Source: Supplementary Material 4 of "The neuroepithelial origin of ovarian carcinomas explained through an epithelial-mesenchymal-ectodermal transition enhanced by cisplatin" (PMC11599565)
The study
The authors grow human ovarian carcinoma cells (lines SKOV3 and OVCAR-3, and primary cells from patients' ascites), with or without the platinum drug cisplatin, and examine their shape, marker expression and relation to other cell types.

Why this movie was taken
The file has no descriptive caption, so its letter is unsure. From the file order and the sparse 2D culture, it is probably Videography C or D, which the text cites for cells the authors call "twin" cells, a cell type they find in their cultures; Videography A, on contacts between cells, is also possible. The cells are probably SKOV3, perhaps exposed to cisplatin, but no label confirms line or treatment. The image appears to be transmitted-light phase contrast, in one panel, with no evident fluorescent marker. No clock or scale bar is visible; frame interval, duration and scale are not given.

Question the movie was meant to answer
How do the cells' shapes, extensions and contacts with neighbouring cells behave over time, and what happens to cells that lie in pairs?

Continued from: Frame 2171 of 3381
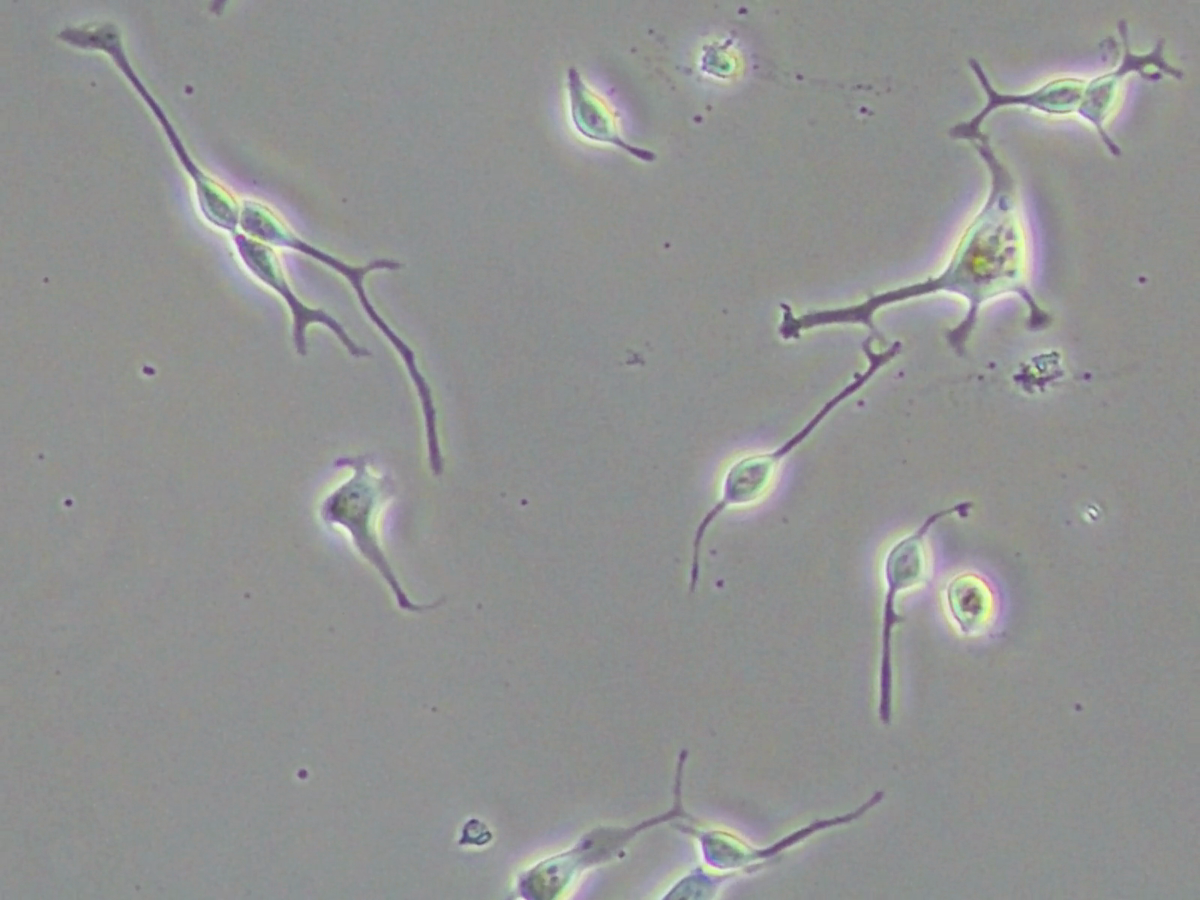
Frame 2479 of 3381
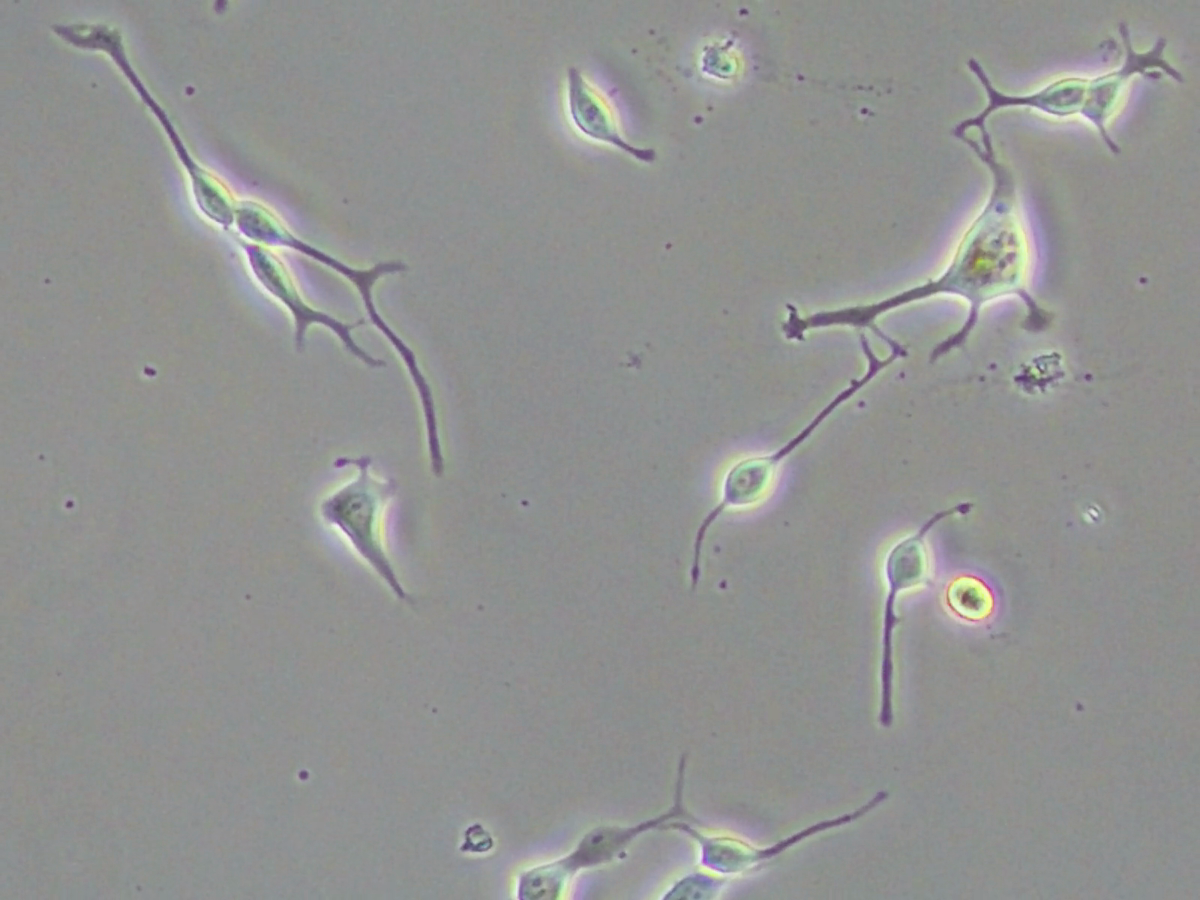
The lower daughter in the cluster of three has turned back toward its relatives. Midway through the interval its outer prong sprouts a side spur, which soon reaches the older partner's arm. The arm keeps its line there, so the contact carries little sideways pull. Meanwhile a gap opens between the daughter's body and the other two, so body contact loosens as arm contact forms. The spur still meets or nearly meets the arm.

The large cell and branched pair stay linked, but their contact opens again into two thin strands around a gap that now lasts, probably as tension pulls on separate adhesion sites. The slender cell keeps the pale strand to its beaded prong, and its other prong grows back to touch or nearly touch the large cell's process as the peak there flattens.

The hooked cell withdraws its trailing thread and becomes more compact, supporting rear release.

The merged body brightens in outline and stays rounded for most of the interval, then shrinks abruptly at the very end. Sudden volume loss favours early death, though without a furrow or blebs mitosis remains possible.

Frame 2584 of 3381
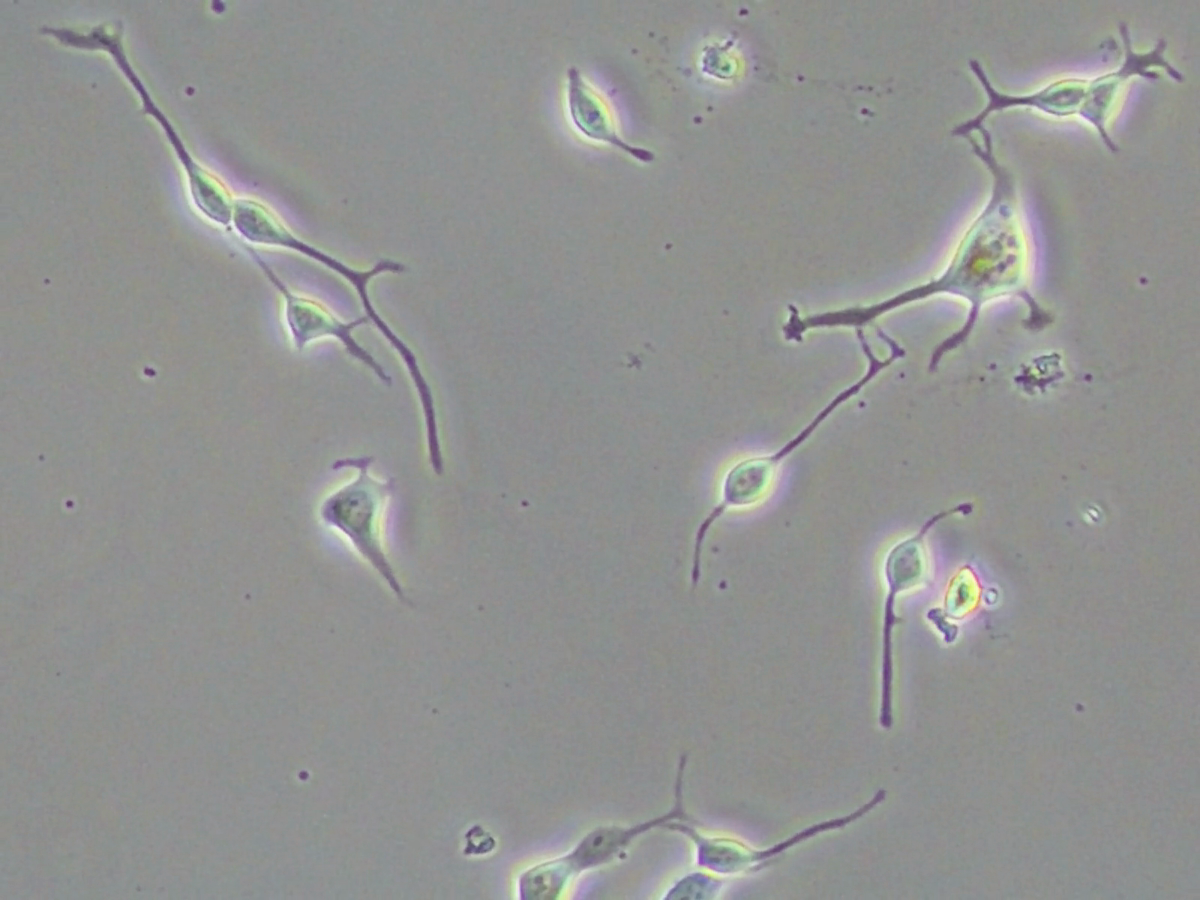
The merged body is dying. Early in the interval it abruptly pushes out blebs, then remains a shrunken, bright core with dark, irregular fragments beside it. This fits apoptosis, in which actomyosin contraction drives blebbing and breakup, though membrane rupture by another route is possible. Mitosis, which I had kept open, is now unlikely, since no daughters form. Whether the earlier merger or cisplatin contributed is unknown, and its arm-bearing neighbour barely reacts.

In the cluster of three, the lower daughter moves its body away from its relatives, gradually at first and then faster midway, until it sits in the base of its own fork. The rear narrows to a thin thread still ending near where the other two bodies meet, and the spur stays at or very near the older partner's arm. The anchored prongs probably let myosin haul the body forward while an old adhesion holds the tail. The other two bodies stay together, so close sisters can separate without breaking every link.

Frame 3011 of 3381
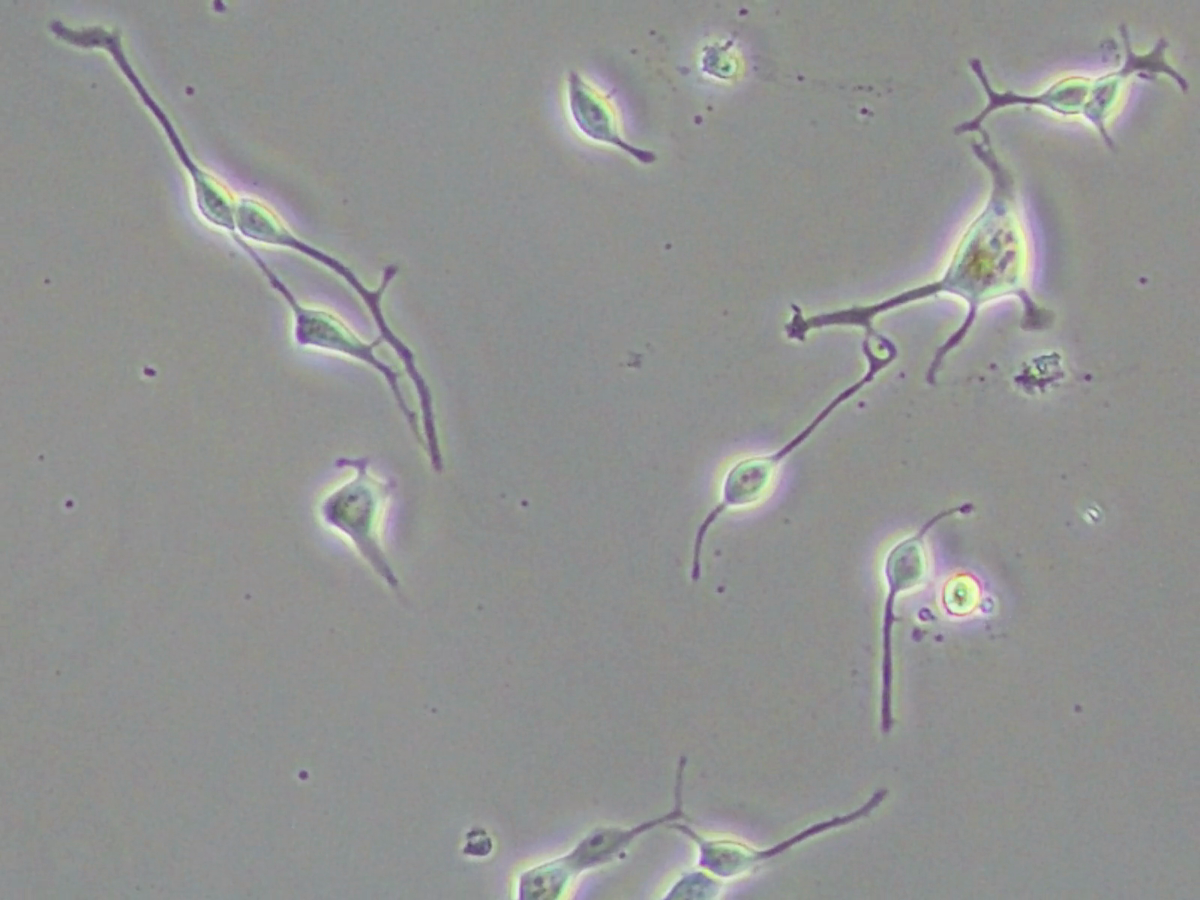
The lower daughter in the cluster of three now runs alongside its older partner's arm. Its outer prong grows steadily along that arm and by late in the interval joins it, through a fine thread, just short of the arm's tip, while its body elongates in the same direction and draws close through the shortened spur. By the end the upper junction has thinned into fine strands. The partner's arm does not bend toward the daughter; instead its branch point slides toward the contact and the kink there straightens, which fits a pull along the arm. The arm probably acts as a guide for actin-driven growth, though a shared direction of spreading is possible. The rear thread persists, so contacts at both ends now tie this daughter to its relatives. The partner meanwhile shortens its side branch, early and quickly.

The slender cell's two prongs converge on one stalk drawn out of the large cell's process, enclosing a small gap. The two bridges have thus probably slid together onto a single adhesion site.

The dead cell's fragments swell briefly into pale vesicles, then shrink to specks beside a rounded core, consistent with late membrane failure. Its neighbour shows no sign of engulfing them.

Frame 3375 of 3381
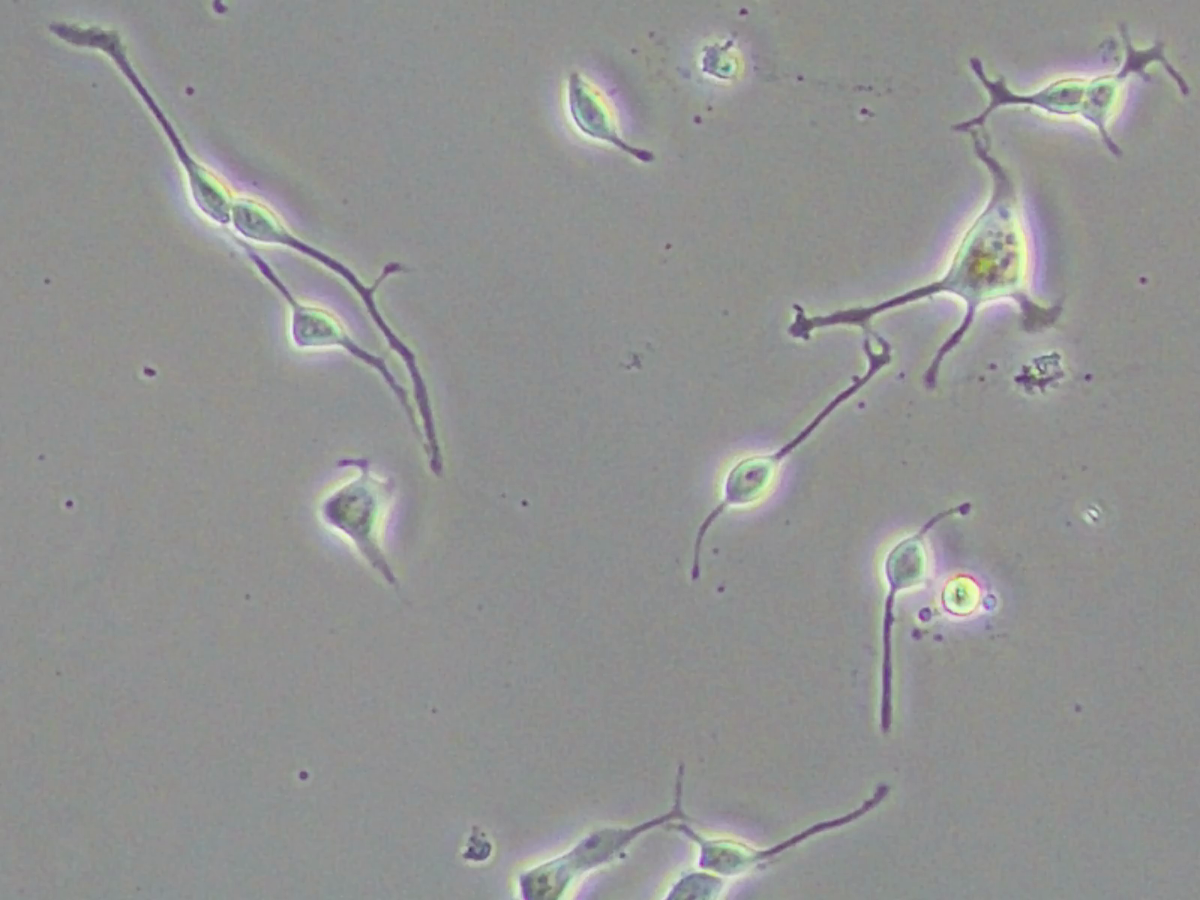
The lower daughter in the cluster of three is peeling its arm away from the older partner's arm from the near end outward. Its outer prong stays joined just short of the partner's arm tip throughout, so the distal contact holds. The upper strands between the two shafts thin one after another; one near the prong's base survives until late, and by the end only fine strands toward the tip remain. Its body also shortens, suggesting that contraction is pulling against the distal contact as side adhesions fail. The rear thread swells near this daughter but pales where it meets the other bodies, probably as cytoplasm drains back and that tie weakens. As the upper strands go, the partner's branch point returns most of the way to its former place.

The slender cell's small loop persists at the end of the large cell's stalk. One prong stays joined, while the other touches and slips off more than once, so that contact is probably a weak adhesion rather than a fusion.

The other two cluster bodies and the branched pair stay paired, and no new division appears. Close pairs here thus have several fates: lasting contact, separation with tethers, or merger followed by death.

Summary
These sparse, probably SKOV3, cells keep compact bodies on long anchored arms whose tips remodel, probably by actin assembly working against adhesion and contraction. Real time is unknown, so I give frame numbers. A round lower-edge cell had divided by about frame 19. The upper member of the longest pair rounded at about 265 and split by 367; by 554 one daughter had refilled the mother's long arm and the other her short spike. The large granular cell and the branched pair touched at about 121 and stayed linked to the end, although the contact opened into two strands. A small rounded pair became one body at about 631–661, stayed single, shrank abruptly by 2479 and blebbed and died by 2584. From 2479 the lower daughter in the cluster of three left its relatives on a tether, then ran along its older partner's arm, joining it near the tip by about 2965. The hooked cell flattened and released its rear by 2479. The lowest spindle cell moved its body toward the border (2101–2173), leaving a flat sheet; it did not divide.

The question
The movie answers this partly. Bodies mostly stay put while arms extend, fork, retract and touch neighbours; some contacts last (large cell and branched pair, 151–3375), while others break and re-form (slender cell, 1744–3375). Pairs share no single fate: the branched pair stays together throughout, the upper daughter and older partner remain apposed (554–3375), their sister separates on a tether (2479–3375), and the small pair merges and dies (631–2584). In a companion movie from the same study, another close pair also separates on a thin tether that lasts to its end. Division produced two close pairings, but the origin of the pairs present at frame 1 is unseen. Without markers, the movie cannot show whether contacts share cytoplasm, whether pairs are a distinct cell type, or whether cisplatin matters.

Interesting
1. Daughters may divide up the mother's polarity. Two threads survived her rounding on opposite sides, and each daughter refilled one. I am fairly confident for both: the spike faded as she rounded and refilled from the lower daughter along the same line. In other cells retraction fibres carry such a shape memory [PMC7614879]; here it seems to give each daughter one end. Image actin, microtubules and adhesions through mitosis, and cut one tether by laser.

2. The small pair's merger may be failed abscission followed by death. The death is well supported; the cause of the merger is uncertain, since fusion or tight compaction could look the same. Label nuclei, membrane and midbody, add a caspase reporter, and compare the fates of merged and unmerged pairs with and without cisplatin.

3. A relative's arm may guide migration: the lower daughter followed its partner's arm almost to the tip. This is one case, so confidence is low; a shared direction of spreading could explain it. Compare many cells beside arms and beside inert adhesive lines, and block cadherins or integrins.

